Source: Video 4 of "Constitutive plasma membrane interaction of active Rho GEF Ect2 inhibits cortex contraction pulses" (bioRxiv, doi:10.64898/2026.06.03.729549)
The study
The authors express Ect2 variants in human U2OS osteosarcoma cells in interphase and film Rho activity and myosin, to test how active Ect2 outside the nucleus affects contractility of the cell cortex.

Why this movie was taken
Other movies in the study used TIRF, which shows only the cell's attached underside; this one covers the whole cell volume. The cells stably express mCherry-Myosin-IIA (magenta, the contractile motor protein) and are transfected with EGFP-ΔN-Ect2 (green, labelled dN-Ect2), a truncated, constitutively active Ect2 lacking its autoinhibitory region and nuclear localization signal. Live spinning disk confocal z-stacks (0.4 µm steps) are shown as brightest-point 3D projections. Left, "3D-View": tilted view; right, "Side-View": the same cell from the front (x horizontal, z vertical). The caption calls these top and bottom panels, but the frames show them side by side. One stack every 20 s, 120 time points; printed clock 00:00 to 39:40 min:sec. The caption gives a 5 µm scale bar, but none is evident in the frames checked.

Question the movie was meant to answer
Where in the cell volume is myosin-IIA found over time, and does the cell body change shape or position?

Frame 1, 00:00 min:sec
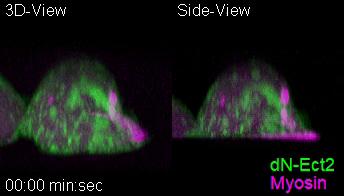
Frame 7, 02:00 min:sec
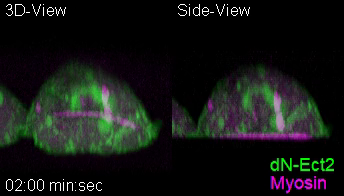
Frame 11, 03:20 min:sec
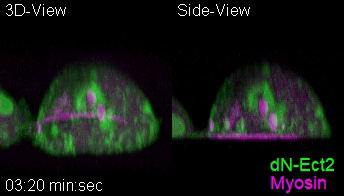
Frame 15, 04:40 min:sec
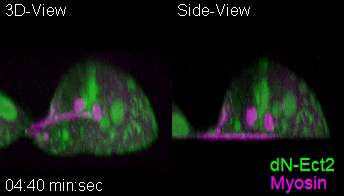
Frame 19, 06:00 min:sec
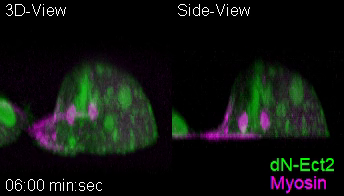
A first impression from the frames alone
The activator and the motor occupy opposite sectors of the same margin throughout more than two laps. Seen: wherever myosin-IIA is dense (away side about 00:00, 14:40-17:00 and 34:20-36:00; neighbour-facing foot about 06:00-09:00 and 24:20-28:20; near margin about 10:00-12:20 and 28:20-31:40) dN-Ect2 is low. Granular dN-Ect2 returns as myosin leaves, with only a narrow overlap at the moving front. Established: Ect2 activates Rho, and Rho activates myosin through ROCK, so a simple recruit-and-activate loop would make activator and motor rise together, perhaps with a short lag. Inference: the variant may be bound to relaxed cortex and released or excluded by active Rho, actin or contraction, giving a depletion or negative-feedback oscillator. Truncation does not abolish this spatial control, so regions remaining in the construct could carry it. Less cytoplasm in the thin contracted foot is the main alternative.

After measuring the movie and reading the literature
Activator and myosin alternate; paper already reports it
In these cells the contractile motor circles the attached edge about every 19 minutes, and the fluorescent Rho activator is dimmest where the motor is brightest; the pattern is real in the sectors that can be seen, but the source paper already plots and discusses it.

The decisive control is missing: no wave-bearing cell carries an inert volume or membrane marker, and none has its contractility perturbed. What follows is a confirmed pattern, not a mechanism.

Seen. In this one cell, myosin-IIA circles the attached edge about every 19 minutes, just over two laps [27]. Truncated Ect2 runs opposite to it in 57 of 72 margin bins; the 15 exceptions are all on the far margin, where the body is projected over the edge [38]. There the correlation is +0.46; in the other sectors it is -0.77 to -0.88 [15]. The relation follows the wave: shifting one trace by 24 frames gives +0.71, by 60 frames -0.82 [27]. The word 'granular' does not survive: overall brightness returns as myosin leaves, whereas texture relative to brightness is higher in the dim phase [38].

It repeats in both other movies that can test it, so in three of three wave-bearing cells. In Movie 6 every grid point is negative (489 of 489) [38]. In Movie 5 all 18 sectors are negative [16], but the cell centre is weak, median -0.34 [38]. GEF-H1 rises with Rho (+0.69) [16], so the measure can detect in-phase behaviour. Movie 7 is a noisier control (+0.37 to +0.49 for Ect2 without its membrane anchor, +0.32 for a non-wave Ect2 cell) [29,38].

Inferred. Some real local loss of Ect2 is likely, because TIRF shows alternation beneath the body in Movie 6 [29] while the Rho sensor rises [16]. But in the 3D movie much of the apparent loss may be thin cytoplasm. At matched side-view height the 3-4-fold loss shrinks to 15-25% in four of six bins, disappears in the tallest and reverses in the thinnest [27].

Untested. Active Rho, actin or contraction might release Ect2. The Rho maximum slightly precedes the Ect2 minimum in Movies 5 and 6, which fits; myosin peaks after that minimum in Movie 6, which does not favour myosin as the trigger [16]. A plain long delay cannot be told from exclusion.

Not new. The preprint calls Ect2 and Rho nearly perfectly anti-phasic and counterintuitive [3,9]. Figure 3H plots it [7], and Supplementary Figure 3 adds myosin, citing 26 cells [8]. Figures 1, 2 and 4 and Supplementary Figures 1 and 2 give mutants and context [26,34-37]. Elsewhere, GEF-H1 is recruited to active Rho [32], and worm ECT-2 is enriched on the same side as myosin [21,31]. What remains is a measurement in this movie and a thickness caution. Interest is low.

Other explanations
1. Less cytoplasm in the thin contracted foot: about 20% as whole explanation, about 80% likely to add much of the amplitude in this movie. For: the 3-4-fold raw loss shrinks to 15-25% at matched height, and vanishes or reverses in two of six bins [27]. Against: TIRF alternation under the body [29]. The height test mixes all depths, and TIRF also depends on membrane-glass distance, so neither settles it.
2. Bleed-through or display artefact: under 3%. Bleed-through would give positive correlation; the GEF-H1 panel does give +0.69 [16]; the one display jump was removed [14,15].
3. Body and organelles displaced by tilting: about 15% as sole cause, may contribute here; the paper shows rocking (Fig. 3G [7]). Against: the TIRF repeats.
4. A long delay rather than release or exclusion: not separable, since over about two cycles a half-cycle lag and exclusion look alike; about 35%, overlapping with the main explanation. My flank test (Ect2 0.92 rising vs 0.81 falling, 12 frames each [27]) is too small to decide.

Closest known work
Nearest: the source preprint (opened), same construct, cells and antiphase including myosin. Left as new: only a measurement in this 3D movie and the thickness caution.
PMC7710677 (passages opened [32]): GEF-H1 is recruited to active Rho in U2OS cells, the opposite phase relation; it cites myosin inhibition of Dbl-family GEFs, a possible negative feedback.
PMC9799973 (passages opened [21,31]): worm ECT-2 is locally depleted from cortex, needing Aurora A and myosin-driven flows; a C-terminal fragment suffices. Same: a truncated Ect2 keeps spatial control. Differs: ECT-2 and myosin are enriched on the same (anterior) side.
PMC9206115 (passages opened [22,30]): Ect2-driven Rho waves chased by the GAP RGA-3/4; passages read give no Ect2-Rho phase.
PMC10659369, PMC4905281, PMC10724141: abstracts only.

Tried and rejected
Far margin as a test sector: contaminated by overlying body, gives r +0.46, reported as contrary [15]. Flank test for delay versus exclusion: 0.92 vs 0.81, 12 autocorrelated frames each [27]. Strong unmixing of Movie 6 (coefficient 0.5) over-subtracted (5/95 ratio -0.01), so no amplitude is taken from it; the sign held at 0, 0.3 and 0.5 [16]. Movie 7 dN-Ect2 row first returned NaN [29]; with a better mask +0.32 [38]. Movie 7 as an in-phase control is weak: the polybasic-deleted cell spans -0.39 to +0.70 and EGFP -0.21 to +0.77 (10th-90th percentile) [38]; the paper's own Fig. 4H is the clearer evidence. Granular-pool idea: relative texture goes the wrong way [38]. No p-value: about two cycles give too few independent samples.

